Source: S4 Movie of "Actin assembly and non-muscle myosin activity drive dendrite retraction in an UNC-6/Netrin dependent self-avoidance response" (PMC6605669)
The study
PVD is a sensory neuron with ordered 1°, 2°, 3° and 4° dendrite branches. The authors use mutants, transgenes and live imaging to ask how the actin cytoskeleton takes part when neighbouring 3° branches of the same neuron meet.

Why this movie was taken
To follow actin at the tips of facing 3° dendrites in a live, immobilised larva (probably late L3 to early L4, no mutation named; exact strain not stated for this movie). Left panel: PVD::mCherry, a cytoplasmic marker showing dendrite shape. Right panel: PVD::LifeAct::GFP, which binds filamentous and monomeric actin; bright foci usually correspond to F-actin. Both panels show the same field and appear in an intensity colour scale (apparently blue low, red high; no key given). White arrows mark two facing 3° dendrites. Spinning disk, 100X objective, deconvolved; one frame about every 1.3 min for 60 min, with a clock in minutes. Scale bar 5 µm. The paper notes that round objects in a companion movie are autofluorescent granules.

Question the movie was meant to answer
How do the positions of the arrowed tips and the LifeAct::GFP signal there behave over time, compared with mCherry?

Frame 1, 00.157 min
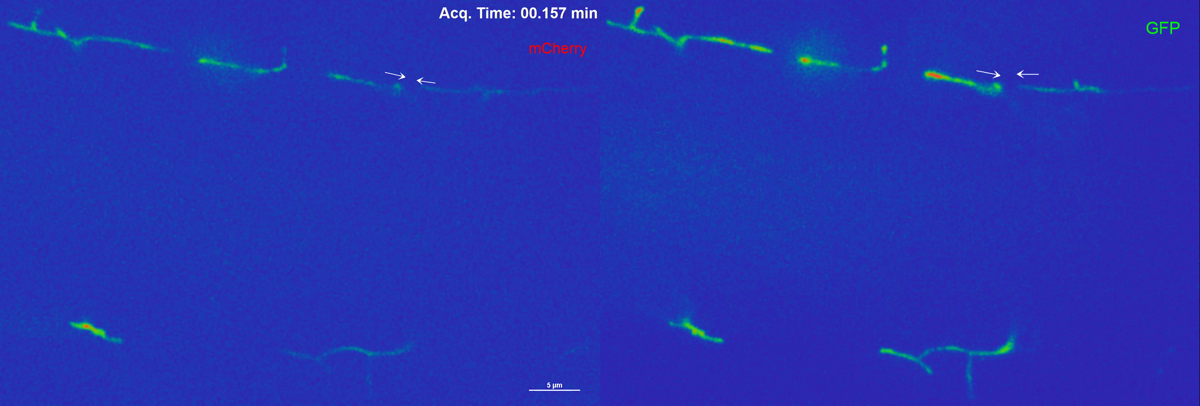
PVD spreads a thin sensory arbor between epidermis and muscle: a 1° dendrite along the body sends out 2° stems, which split into 3° branches running lengthwise, from which 4° branches rise. In other work, the receptor complex containing DMA-1 and HPO-30 couples epidermal guidance cues to actin regulators that drive branching. Facing 3° branches of the same cell normally stop or withdraw on meeting, leaving a gap so that neighbouring units do not overlap. UNC-6/netrin signalling has been implicated in this self-avoidance. The movie tests how actin at the tips behaves during such an encounter, with mCherry separating changes in actin from changes in dendrite volume.

At the start, the two arrowed 3° tips are apart, with a gap of roughly 1.5–2 µm. LifeAct::GFP is uneven along the arrowed pair: it is strongest at the far end of one dendrite, moderate at that dendrite's facing tip, and weak in its partner. The mCherry signal is much flatter there, so the LifeAct foci probably reflect local F-actin rather than just thicker cytoplasm. Short side branches, probably young 4° branches, also carry LifeAct at their ends. The 1° dendrite is not visible, probably lying outside this focal plane. One frame cannot show whether the arrowed tips are advancing, paused or retracting.

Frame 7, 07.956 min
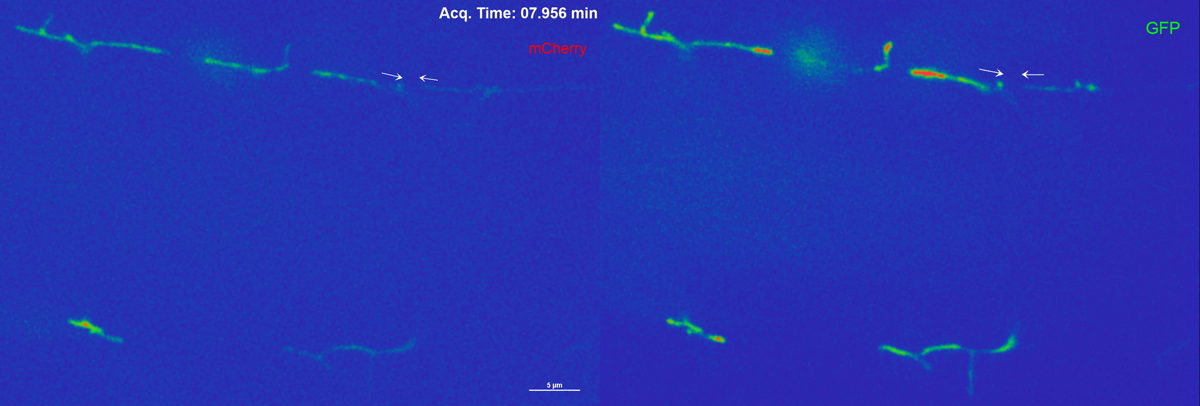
PVD is redistributing F-actin among its 3° dendrites faster than it changes their shape. The arrowed pair has not met. Both tips stay roughly in place in mCherry, and LifeAct::GFP at the near tip brightens and dims without a lasting rise. Its partner's tip fades in LifeAct, so the gap looks slightly wider there, but mCherry does not clearly show withdrawal. A faint process slants from the near tip toward the body midline, where the 1° should lie, and appears at the same place in both channels. It is probably this unit's 2° stem, which would make the near tip a short 3° stub at the 2°/3° junction.

The clearest growth is at the other end of the first arrowed dendrite, probably the tip of the unit's opposite arm. Its strong LifeAct focus moves outward with the mCherry tip, gaining about 1.5 µm in 8 min. That fits actin polymerisation pushing the membrane forward.

Farther along the row, one 3° dendrite gathers LifeAct into a compact, persistent tip focus from about 3–4 min, with little advance, while the dendrite facing it loses its focus though mCherry remains. F-actin enrichment alone therefore does not predict extension; some foci may mark paused tips. A focus shift could contribute to the fading, given the hazy, probably autofluorescent granule there.

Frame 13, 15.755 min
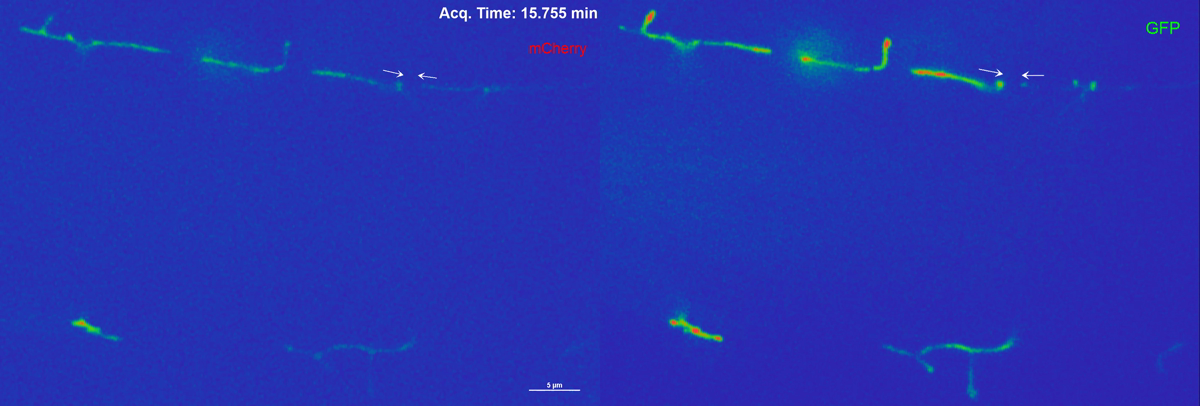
PVD is cycling F-actin at its 3° tips without closing the arrowed gap. The near tip builds a strong LifeAct::GFP focus at about 9–12 min, loses it by about 13 min, and regains much of it by 15.8 min, while its mCherry outline barely moves. The partner stays faint apart from a brief tip focus at about 13 min, just as the near focus is lost, with mCherry still present. With no visible contact or withdrawal, these pulses probably reflect local actin assembly and turnover at paused tips, although a focus shift could contribute.

The first dendrite's far end has now stalled despite strong LifeAct, so its earlier push was not sustained. In the neighbouring pair, the dendrite that had lost its focus regains one, which appears about 2 µm nearer its tip by 14–16 min, as its opponent's focus weakens. mCherry shows little advance in either.

In the opposite row, two side branches, probably 4°, end up only about 0.5 µm longer in LifeAct, and one gains a LifeAct-rich end. The actin at these branch ends therefore changes more than their length.

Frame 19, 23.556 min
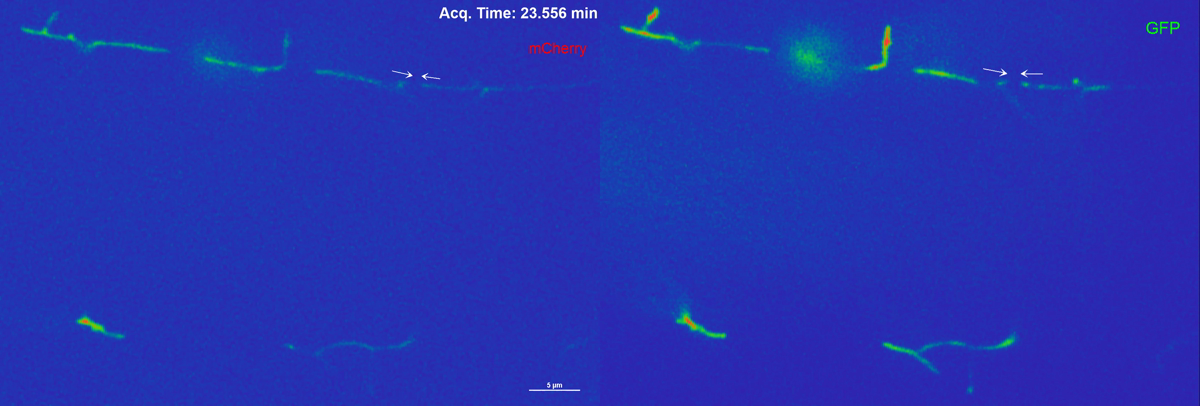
PVD now assembles F-actin at both arrowed 3° tips together, then loses most of it from the near one. The near tip holds a strong, fluctuating LifeAct::GFP focus from about 17 to 22 min. Its formerly faint partner gains one that peaks near 20–21 min, so that tip was not simply inactive. The LifeAct-labelled ends approach to about 1 µm at 22.3 min, when the near tip also stands about 0.4 µm farther forward in mCherry, but no contact is resolved.

Between 22.3 and 23.6 min the near tip's focus collapses, after LifeAct has thinned just behind it. The mCherry outline largely remains, so this is actin loss or redistribution rather than clear withdrawal. It could be an early step toward retraction, a response to brief unresolved contact, or another turnover cycle like the drop at 13 min.

PVD's clearest growth is now in the neighbouring pair, where the 4° branch beside the gap carries strong LifeAct at its end and extends from about 3 to 4 µm, with mCherry following. Here F-actin enrichment does go with elongation, unlike at the 3° tips. LifeAct fades along the 3° dendrite by the granule and in a side branch of the opposite row, so a focus shift may contribute there.

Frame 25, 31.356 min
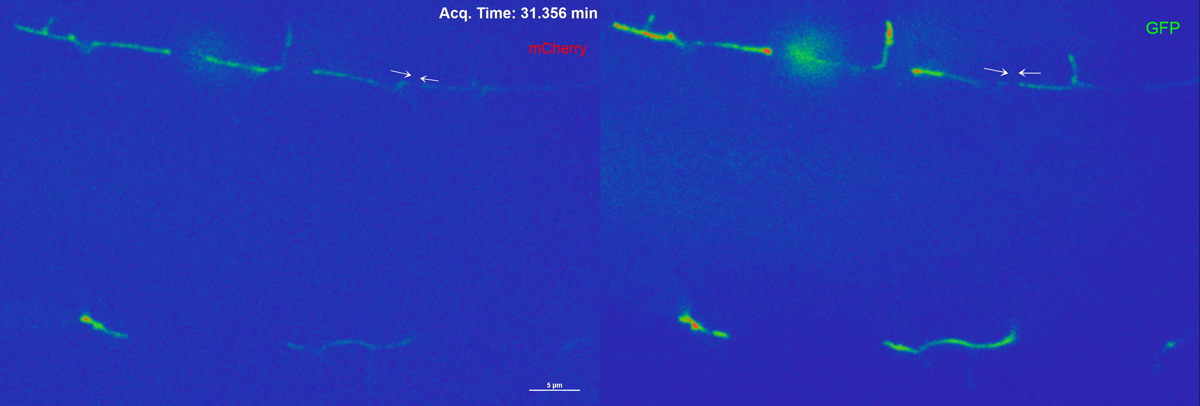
PVD rebuilds F-actin at the near arrowed tip, pushes it slightly toward the partner, and then loses the actin again. LifeAct::GFP returns there by 27.5 min. By 30.1 min its focus has moved about 0.7 µm toward the partner and the mCherry edge about 0.6 µm, so this pulse did drive a small protrusion. The gap narrows to less than about 1 µm in LifeAct, but no contact is resolved. By 31.4 min LifeAct is largely gone while mCherry keeps about half of the advance, so actin leaves before the membrane returns. The collapse at 23.6 min therefore looks more like part of a turnover cycle than a commitment to retract.

As this focus fades, LifeAct strengthens at the dendrite's far end. Actin may be shifting between ends, but independent local cycles would look similar.

The partner instead grows a side branch, probably a young 4° dendrite. A LifeAct-rich swelling forms at its base by 27.5 min, and the branch then lengthens by about 2 µm within 2.6 min. F-actin-rich swellings precede branch growth in PVD in other work too (PMC8290545). mCherry barely resolves this branch so far. In the neighbouring pair, the 4° branch reaches nearly 5 µm, while the dendrite facing the granule builds a persistent tip focus from 26 min without advancing. In the opposite row, the side branches lose most of their LifeAct, suggesting actin loss, retraction or defocus.

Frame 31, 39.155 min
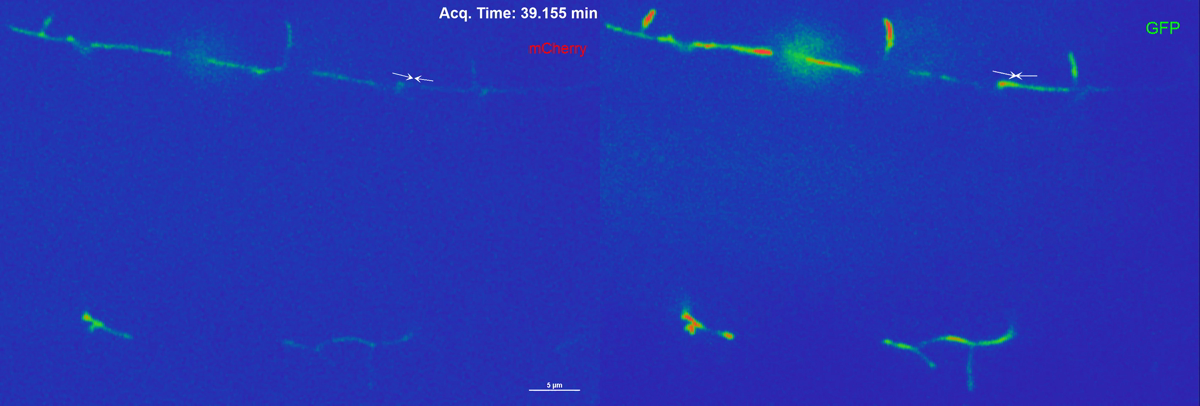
PVD now brings the arrowed 3° dendrites into probable contact. The partner first builds LifeAct::GFP along its shaft, about doubling it by 36.6 min, while shaft mCherry stays flat, so F-actin rises there before the tip moves. Until then the partner's LifeAct still ends short of the near tip, which carries only small foci at 32.7–34 min. By 37.9 min the partner's signal reaches about 2 µm farther, into the near tip's position, and by 39.2 min it ends in a strong focus there. mCherry also rises faintly across the gap at 37.9–39.2 min, so a very thin extension probably spans it, although part of the focus may belong to the near tip.

The near dendrite's far end makes a brief protrusion of about 1 µm at 35.3 min in both channels and gives most of it back. This dendrite then loses most LifeAct, including its far-end focus, while its mCherry persists. This may be a response to contact or another turnover cycle; retraction is not yet visible.

The partner's young 4° branch, about 4 µm long in LifeAct, now shows in mCherry as well, so it is a real process. In the neighbouring pair, LifeAct spreads along both shafts but their gap remains. In the opposite row, a side branch's LifeAct returns, apparently in the same place, so its earlier loss was probably actin turnover or defocus rather than retraction.

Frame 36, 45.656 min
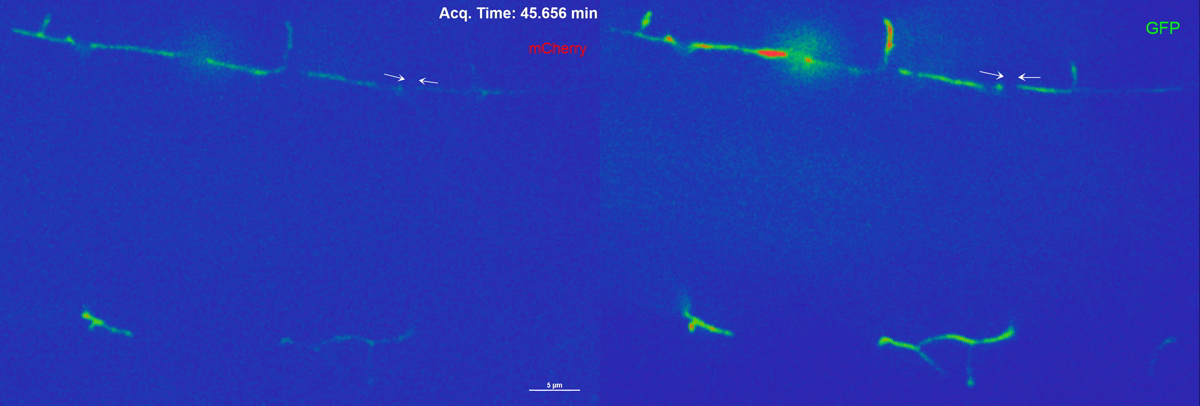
PVD now separates the arrowed 3° dendrites, as expected for contact-induced self-avoidance. At 40.5 min the partner's end focus has weakened, while a faint mCherry link still crosses the gap. By 41.8 min the link is gone, and by 43.1 min the LifeAct::GFP end has drawn back about 2 µm, close to where it stood before the approach. The F-actin does not simply vanish: the partner's LifeAct peak moves about 5 µm from tip to shaft between 39.2 and 41.8 min, and shaft LifeAct rises further before falling, while shaft mCherry stays flat. Rearward actin flow, perhaps driven by myosin, or disassembly at the tip with assembly behind it would both fit. In other work, the actin regulator UNC-34 (Ena/VASP) acts downstream of netrin in this self-avoidance (PMC8290545), so actin assembly could serve withdrawal as well as growth.

The near dendrite refills with LifeAct, first at its far end from 43.1 min. That end advances about 1 µm in LifeAct but only about 0.5 µm in mCherry, before LifeAct spreads along the shaft by 45.7 min. Its facing tip regains only a small focus and shows no clear retraction.

The partner's young 4° branch shortens from about 4 to 3 µm, while one in the opposite row extends by almost 2 µm between 39.2 and 41.8 min in LifeAct. In the neighbouring pair, the persistent tip focus beside the granule reaches about 1 µm farther in the last frame, too recent to call sustained growth.

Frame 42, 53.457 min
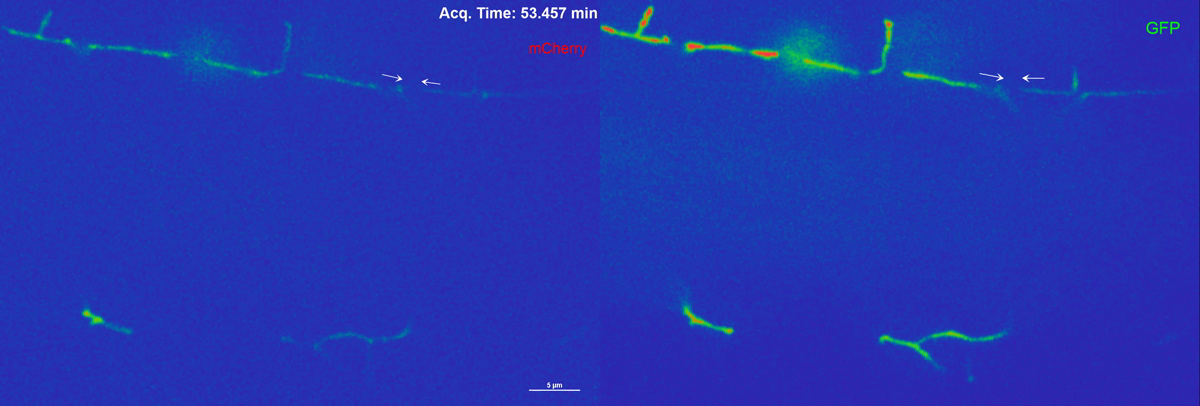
PVD keeps the arrowed 3° dendrites apart after their probable contact, and F-actin now leaves both facing ends. The near tip holds a compact LifeAct::GFP focus from about 47 to 51 min, then loses it. Stronger LifeAct remains 2 µm or more back in the shaft, while mCherry still marks the tip, so actin has cleared without resolved membrane retraction. The faint process angling off this tip toward the midline, probably its 2° stem, shows again as the focus clears. The partner dims, and its LifeAct end lies 0.5–1 µm farther back. Low tip F-actin would plausibly prevent another advance, though earlier foci here also vanished and returned.

The partner's young 4° branch almost loses its LifeAct by 51–52 min and then shows only about 2 µm of it, while LifeAct slowly rises in the partner's opposite 3° arm. The branch is probably retracting, though mCherry is too faint there to prove it.

In the neighbouring pair, the dendrite beside the granule gives back most of its 1 µm advance, so that was not sustained growth. Its opponent's tip focus gives way to LifeAct along the shaft from 49.6 min, while the nearby 4° branch fills toward its base. Since F-actin rises elsewhere in the same row, global bleaching cannot explain the losses.

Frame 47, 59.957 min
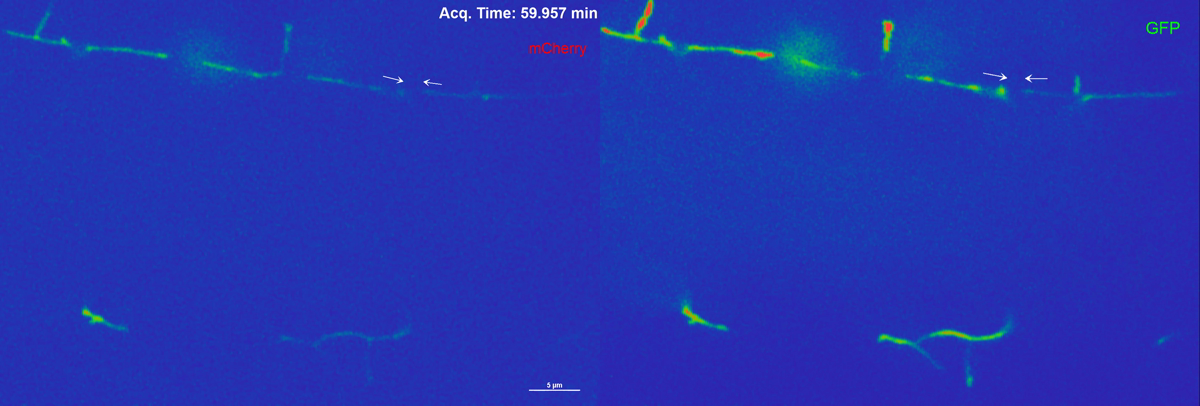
PVD keeps the arrowed 3° dendrites separate to the end of the hour, even though F-actin returns to the near tip. LifeAct::GFP forms a focus there by 54.8 min, nearly vanishes by 57.4 min while the shaft stays bright, and is compact and strong again at 60 min. The partner stays faint, the gap remains about 1.5–2 µm, and mCherry shows no clear advance. The loss in my last note was thus another turnover cycle, and low tip F-actin alone cannot explain the lasting separation. Contact signalling may instead limit whether actin assembly becomes protrusion, but this is a guess. In other work, the protease KPC-1 is proposed to lower DMA-1 at sister contacts and so promote withdrawal (PMC11333003); nothing here reports it.

The partner's F-actin now lies mainly in its opposite 3° arm, where LifeAct is highest at about 57 min while mCherry stays flat. Its 4° branch refills with LifeAct but ends about 2 µm from the shaft, clearly shorter than before, so this young branch was not consolidated.

In the neighbouring pair, LifeAct extends from the 3° shaft into the 4° branch at 54.8 min, then clears from the branch base and concentrates at its end by 58.7 min. The mCherry outline persists and the end does not advance, so F-actin is redistributing or turning over inside a stable branch. In the opposite row, one thin 4° branch gains LifeAct along its length, with at most slight growth.

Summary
PVD builds its arbor with 3° dendrites that actin assembly can push forward but that normally stop or withdraw on meeting a sister branch. In this larva, F-actin changed faster than dendrite shape. The arrowed tips began about 1.5–2 µm apart. The near tip, probably a short stub at its 2°/3° junction, repeatedly gained and lost LifeAct::GFP foci (about 9–12, 17–22 and 27.5–30 min) and made one protrusion of about 0.6 µm at 30 min. The partner then filled with LifeAct, reached the near tip at 37.9–39.2 min and probably touched it, as a faint mCherry link also crossed the gap until 40.5 min. Between 39.2 and 43.1 min its LifeAct peak moved back into the shaft and its end withdrew about 2 µm. The gap persisted to 60 min although F-actin returned to the near tip.

Elsewhere, the first dendrite's far end advanced about 1.5 µm by 8 min and about 0.5 µm more in mCherry by 44 min. One 4° branch roughly doubled in length, with most growth by about 35 min, and stayed stable. The partner's young 4° branch grew to about 4 µm by 30 min, then shortened to about 2 µm in LifeAct.

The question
The movie answers this in large part. The near tip moves little in mCherry while its LifeAct focus cycles (strong at 28.8, mostly gone at 31.4, strong again at 60 min). The partner's tip approaches with rising LifeAct and reaches the near tip at 37.9–39.2 min. It then withdraws while LifeAct falls at the tip but rises in the shaft, peaking there at 41.8 min with shaft mCherry flat. F-actin therefore relocates during separation rather than simply disappearing. The brief mCherry link supports true contact and membrane withdrawal, but it is close to the detection limit. With one encounter, and earlier tip-actin losses without contact, the movie cannot show that contact caused the withdrawal or what force drove it.

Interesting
1. The partner's LifeAct peak moves rearward by about 5 µm within 3 min of contact, as the tip withdraws. This could be actomyosin flow pulling the branch back, or tip disassembly with new assembly behind. The shift is clear, its mechanism is not. Photoconverting actin at the tip would separate flow from turnover, and imaging or removing non-muscle myosin would test for pulling.

2. The near tip cycles F-actin with almost no net advance. The stub may keep probing while adhesion or guidance cues limit protrusion. I am fairly confident of the cycling, less of its meaning. Faster volumetric imaging with a membrane marker would exclude defocus, and altering DMA-1 or HPO-30 would test coupling. The two ends of this dendrite show no consistent alternation over the hour, so a shared, limiting actin pool is not supported.

3. Two neighbouring 4° branches meet different fates: both grow with LifeAct-rich ends, but only one keeps its length. Early F-actin therefore does not guarantee consolidation; binding to epidermal guidance ligands may decide it. The fates are fairly clear, the cause is a guess. Comparing DMA-1 levels in branches that stay and branches that shorten would test it.

